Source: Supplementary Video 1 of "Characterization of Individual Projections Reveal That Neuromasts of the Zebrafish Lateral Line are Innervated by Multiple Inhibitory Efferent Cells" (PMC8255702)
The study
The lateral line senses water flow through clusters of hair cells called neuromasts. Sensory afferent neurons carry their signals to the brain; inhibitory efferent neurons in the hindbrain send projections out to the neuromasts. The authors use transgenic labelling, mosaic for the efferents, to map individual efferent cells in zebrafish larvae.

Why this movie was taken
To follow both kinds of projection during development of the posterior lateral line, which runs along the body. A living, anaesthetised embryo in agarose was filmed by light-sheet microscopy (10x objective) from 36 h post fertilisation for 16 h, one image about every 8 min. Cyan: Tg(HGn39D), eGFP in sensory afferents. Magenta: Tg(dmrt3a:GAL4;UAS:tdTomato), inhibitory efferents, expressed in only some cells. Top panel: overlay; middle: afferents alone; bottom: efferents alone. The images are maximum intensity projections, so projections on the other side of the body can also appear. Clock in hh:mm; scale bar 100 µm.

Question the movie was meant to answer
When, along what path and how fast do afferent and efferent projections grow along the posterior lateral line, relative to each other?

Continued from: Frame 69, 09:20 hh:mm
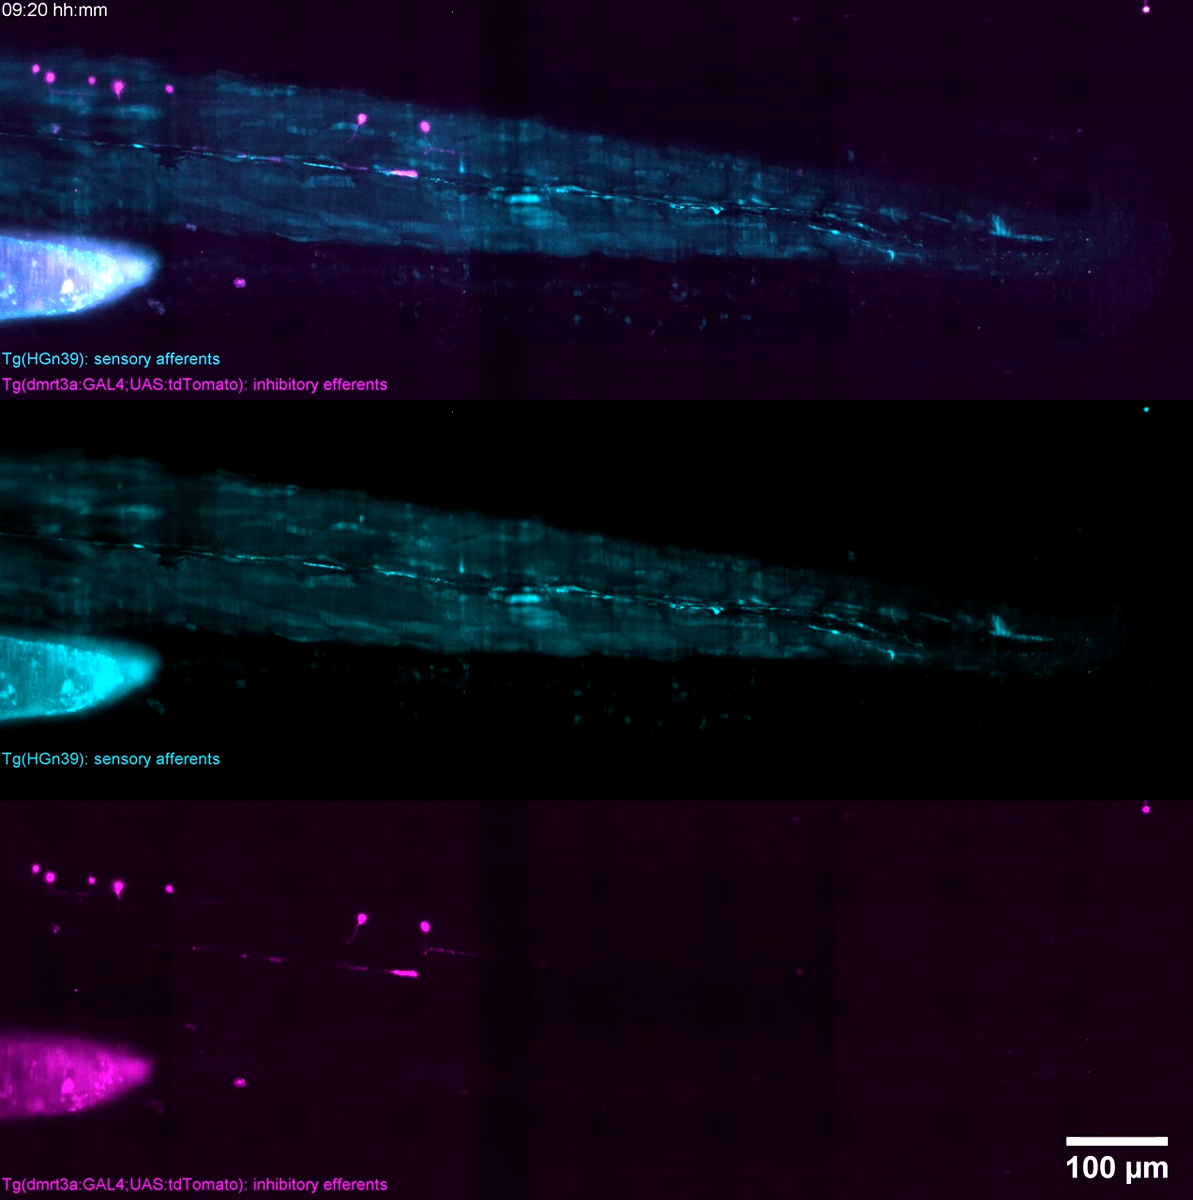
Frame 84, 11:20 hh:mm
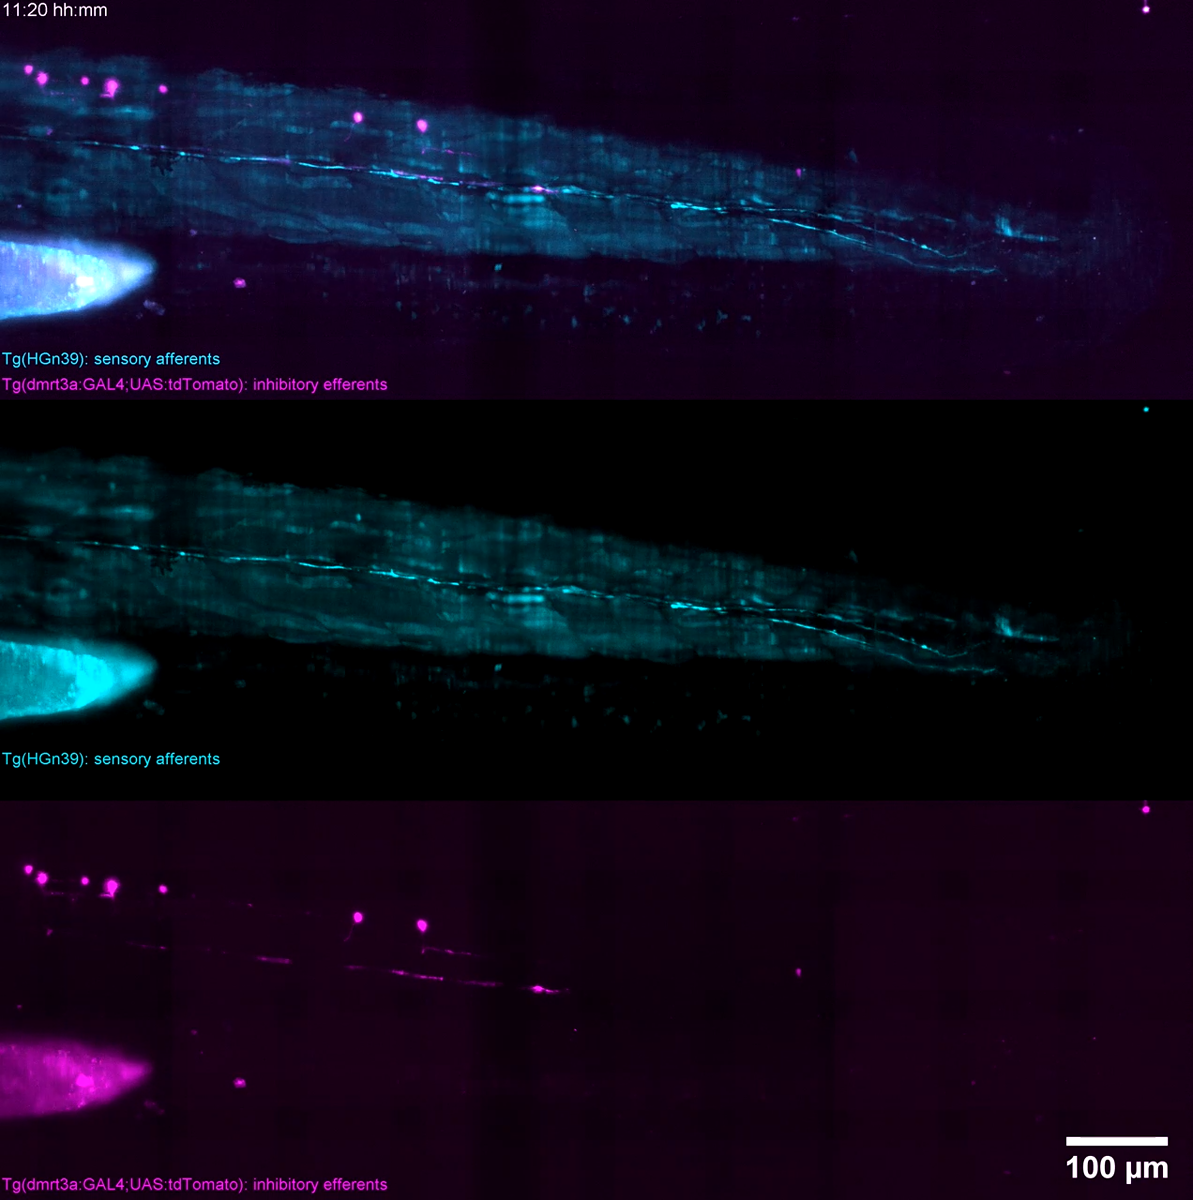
The efferent keeps growing along the established afferent nerve. Its tdTomato-labelled leading end gains about 150 µm in two hours, near 75 µm per hour, starting slowly and then holding a fairly steady pace after about 09:36. The thick growth cone stretches into a thinner, beaded shaft; from 10:56 a bright swelling stays near mid-tail, and by 11:20 a fine process extends about 30 µm beyond it. The swelling may be a growth cone reorganising or a varicosity left behind; with no hair-cell label, a synaptic target cannot be inferred.

The afferents are slowing. Their farthest processes gain about 75 µm, but more than half of that comes before 10:00; over the last hour or so they move less than 20 µm per hour. The efferent therefore narrows the gap to roughly 430 µm. The two HGn39D eGFP strands now end about 35 µm apart, the lower running along the ventral edge of the tail muscle and the upper beginning to arch dorsally. An approaching end of primordium migration would explain the slowdown, but the primordium is not labelled.

One anterior, probably spinal, neuron's descending process now seems to turn headward, and a dorsal tdTomato spot farther tailward brightens.

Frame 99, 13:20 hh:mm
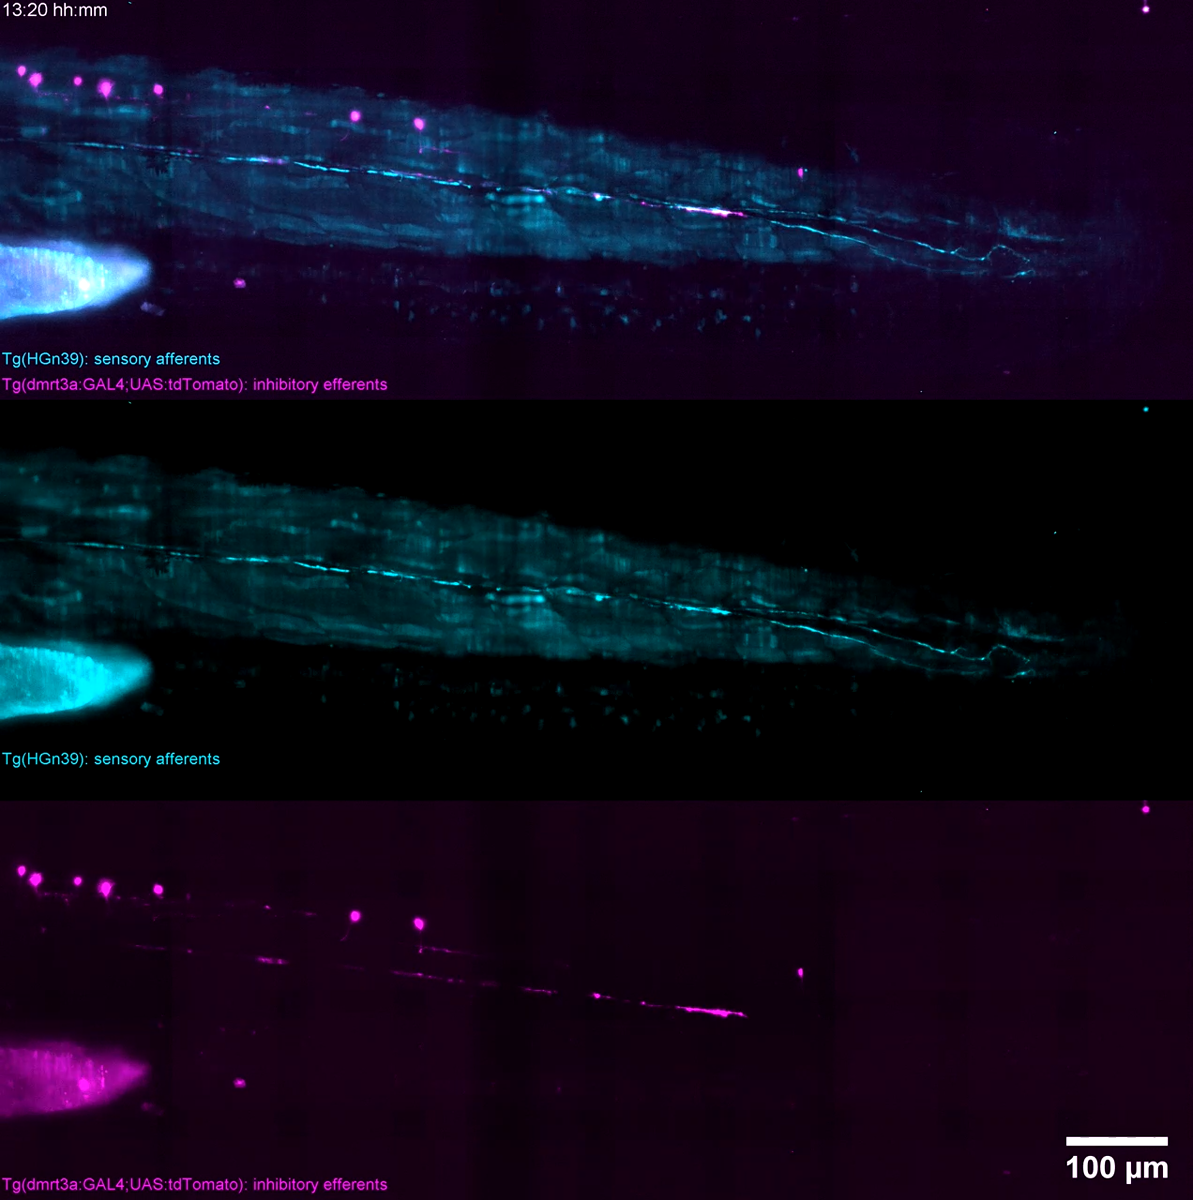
The efferent keeps closing on the afferent front, which has nearly stopped extending. Its tdTomato-labelled tip gains about 180 µm along the HGn39D eGFP nerve, averaging near 90 µm per hour: near 110 µm per hour until 12:00, then less steadily, and about 50 after 13:04. As it slows, the tip becomes a thick growth cone roughly 60 µm long. The nerve beside it also looks brighter, but tdTomato probably leaks into the eGFP channel at its brightest points, so this is not evidence of an afferent cue.

The mid-tail swelling stayed in place while the axon advanced, then faded, so it was a transient varicosity left behind. Another bead now persists about 55 µm farther tailward.

The farthest afferent end gains only about 35 µm, under 20 µm per hour. The upper strand instead arches around a rounded, unlabelled area, and the two ends lie close together. At 49 h post fertilisation this fits the primordium finishing its migration, which in other studies reaches the tail tip at about 48 h (PMC7841142), and the afferents beginning to arborise around terminal neuromasts, though neither is shown. The gap shrinks to about 280 µm.

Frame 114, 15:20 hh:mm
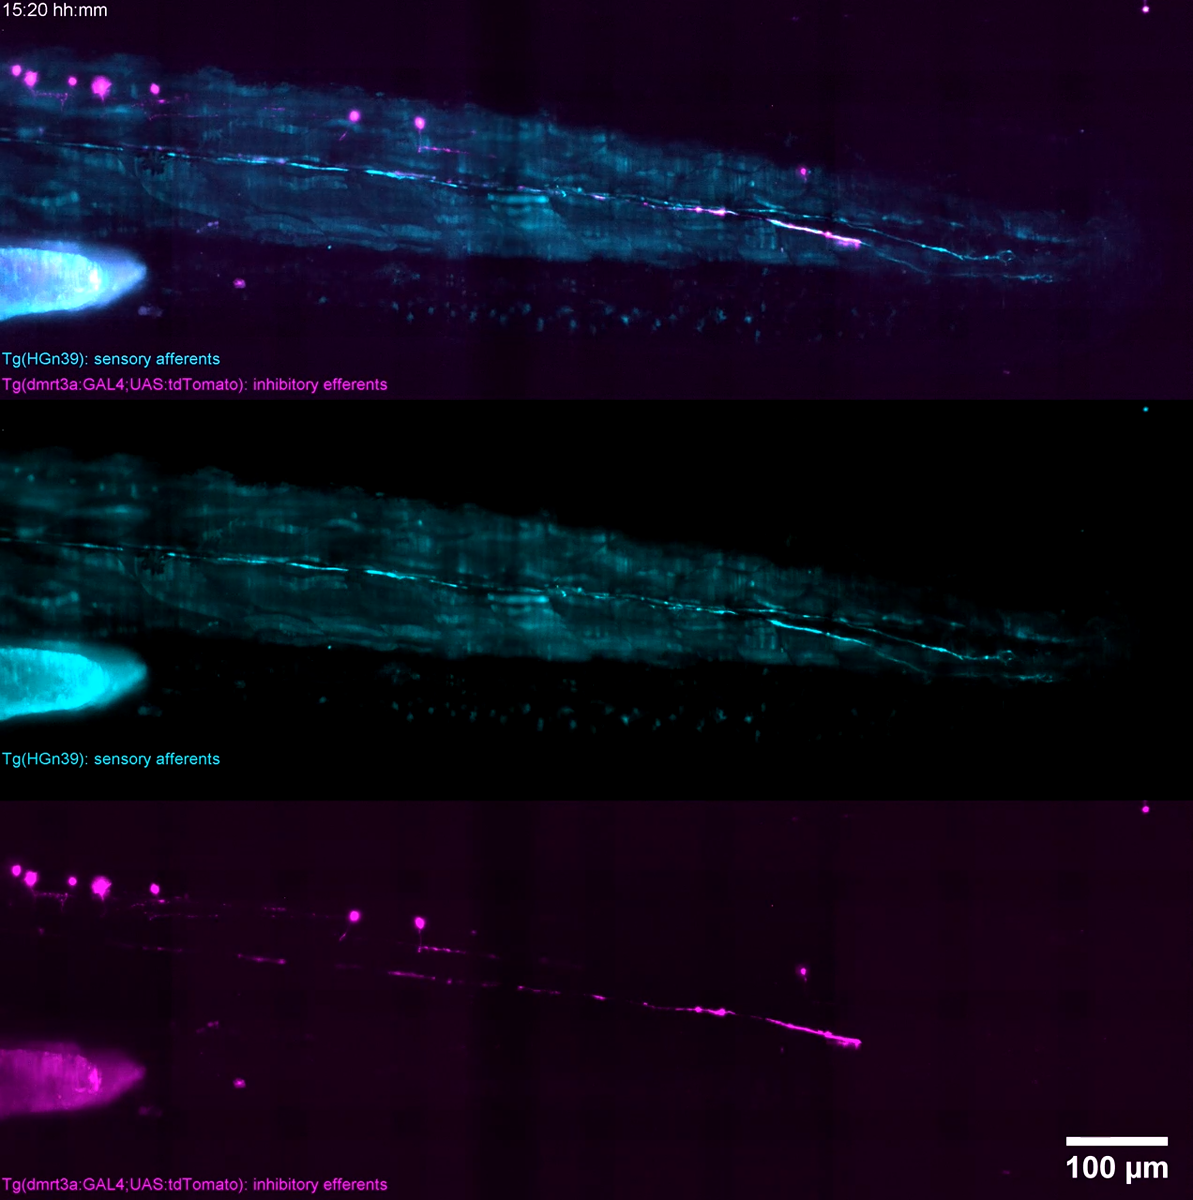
The efferent now commits to one of the two distal afferent strands, following the more ventral one where they diverge. This suggests contact with a particular fascicle or its glia guides it, though the second strand may still be the opposite side's nerve. Its tdTomato-labelled tip gains about 115 µm, averaging near 60 µm per hour: it stalls until about 13:44, just where the strands part, sends a fine process ahead by 14:00, then advances at roughly 60–80. The old swelling stays behind as a beaded varicosity while a new leading thickening stretches to about 90 µm. The nerve brightens along with the moving growth cone, as expected if part of that signal is tdTomato leaking into the eGFP channel.

The farthest afferent end gains only about 25 µm, mostly before 14:10. The upper strand's arch pulls back and curls into a small loop about 15 µm across, and the lower end also opens into a loop by about 15:00. In closer-up recordings from the same study, afferents form such loops around neuromast cells, so terminal arbors are probably taking shape. The efferent therefore trails by only about 195 µm.

The dorsal, probably spinal, neurons keep their places while thin lengthwise neurites among them become easier to see.

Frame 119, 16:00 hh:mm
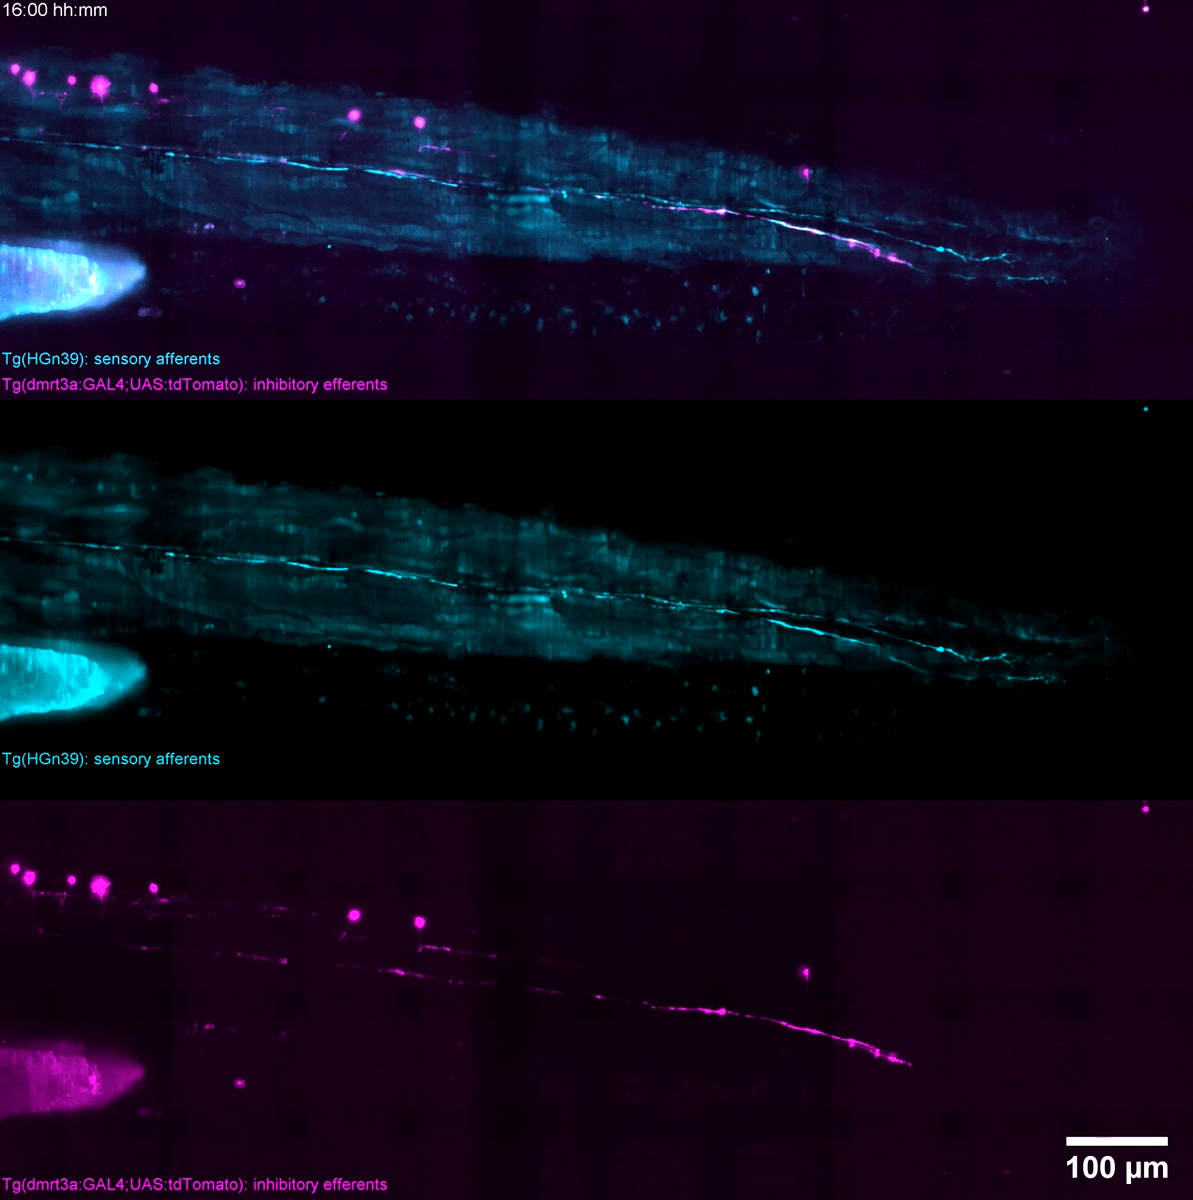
The efferent is still extending along the more ventral afferent strand as the movie ends, and its leading growth cone is streamlining from a blunt club into a tapered tip. Its tdTomato-labelled tip gains about 50 µm in 40 minutes, near 80 µm per hour overall: slowly until about 15:36, then nearer 100. As it speeds up, the thick ending breaks into a string of swellings, some projecting ventrally from the shaft, with a fine process beyond them. One lies near the tip's position at 15:20, so material is probably left behind as varicosities or short side protrusions. Without hair-cell or synaptic markers, these cannot be called contacts.

The farthest afferent end gains no more than a few micrometres, so the gap closes to about 145 µm. The one clearly followed efferent therefore came after the afferents and kept to their path at a similar pace, about 75 µm per hour against their 70 over the same stretch of tail. It closed the gap mainly because the afferents had nearly stopped, and did not catch them by 52 h post fertilisation. Mosaic labelling could still hide earlier efferents. The dorsal, probably spinal, neurons do not change.

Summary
The posterior lateral line is wired in both directions: afferents carry hair-cell signals to the brain, and hindbrain efferents return inhibition to the same neuromasts. In this embryo the two arms grow in sequence. The HGn39D-labelled afferent front is already past the yolk extension at 00:00 and advances along the myoseptum at roughly 50–85 µm per hour, as expected of growth cones riding the unlabelled primordium. It fans into two strands from about 06:40, slows sharply after about 10:00, and its ends curl into small loops near the tail tip.

One tdTomato-labelled axon, probably a hindbrain efferent, enters near the yolk end at about 04:40. It follows the existing nerve at an average of about 75 µm per hour, leaving beads behind. After a stall of about half an hour near 13:20 it follows the more ventral of the two strands. At 16:00 it is still growing, about 145 µm behind the farthest afferent end. Meanwhile dorsal, probably spinal, dmrt3a neurons brighten, and some extend neurites.

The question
The movie answers it for one efferent. The order and path are clear: 03:20 shows an afferent front without an efferent, 09:20 shows the efferent about 510 µm behind on the same nerve, and 13:20 and 16:00 show it closing in along that nerve. It reaches places the afferent front had passed roughly 7–8 h earlier. Over the stretch that both crossed, the afferents averaged about 70 µm per hour and the efferent about 75, so the gap shrinks mainly because the afferents stop.

The start of outgrowth is outside the field, and projection may mix the two sides. Mosaic labelling may hide earlier efferents, and one embryo cannot establish a general delay.

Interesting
First, the efferent thickens and stalls at about 13:12–13:44, where the afferent strands diverge. It may be sampling alternative tracks, but the strands may belong to opposite sides. Confidence is low. Side-resolved imaging, with glia labelled, would test this.

Second, the axon leaves swellings: one fades by 13:20, while others persist, and several near the tip at 16:00 project ventrally. A closer-up recording from the same study shows a swelling with side twigs staying at a neuromast while the growth cone moves on, and efferent collaterals are reported to appear hours after the growth cone has passed (PMC13061224). Some swellings here may therefore mark future branch points, but others could be transported cargo. I am confident they form, but not of their function. Synaptic-vesicle and hair-cell markers would separate these.

Third, the efferent, with a ready-made nerve to follow, grows hardly faster than the pioneers did. An existing track may thus set the route more than the speed, or each axon may be near its own limit. The similar speeds are fairly secure for this embryo; the cause is a guess. Removing afferents, glia or the primordium separately, then measuring efferent growth, would test it.

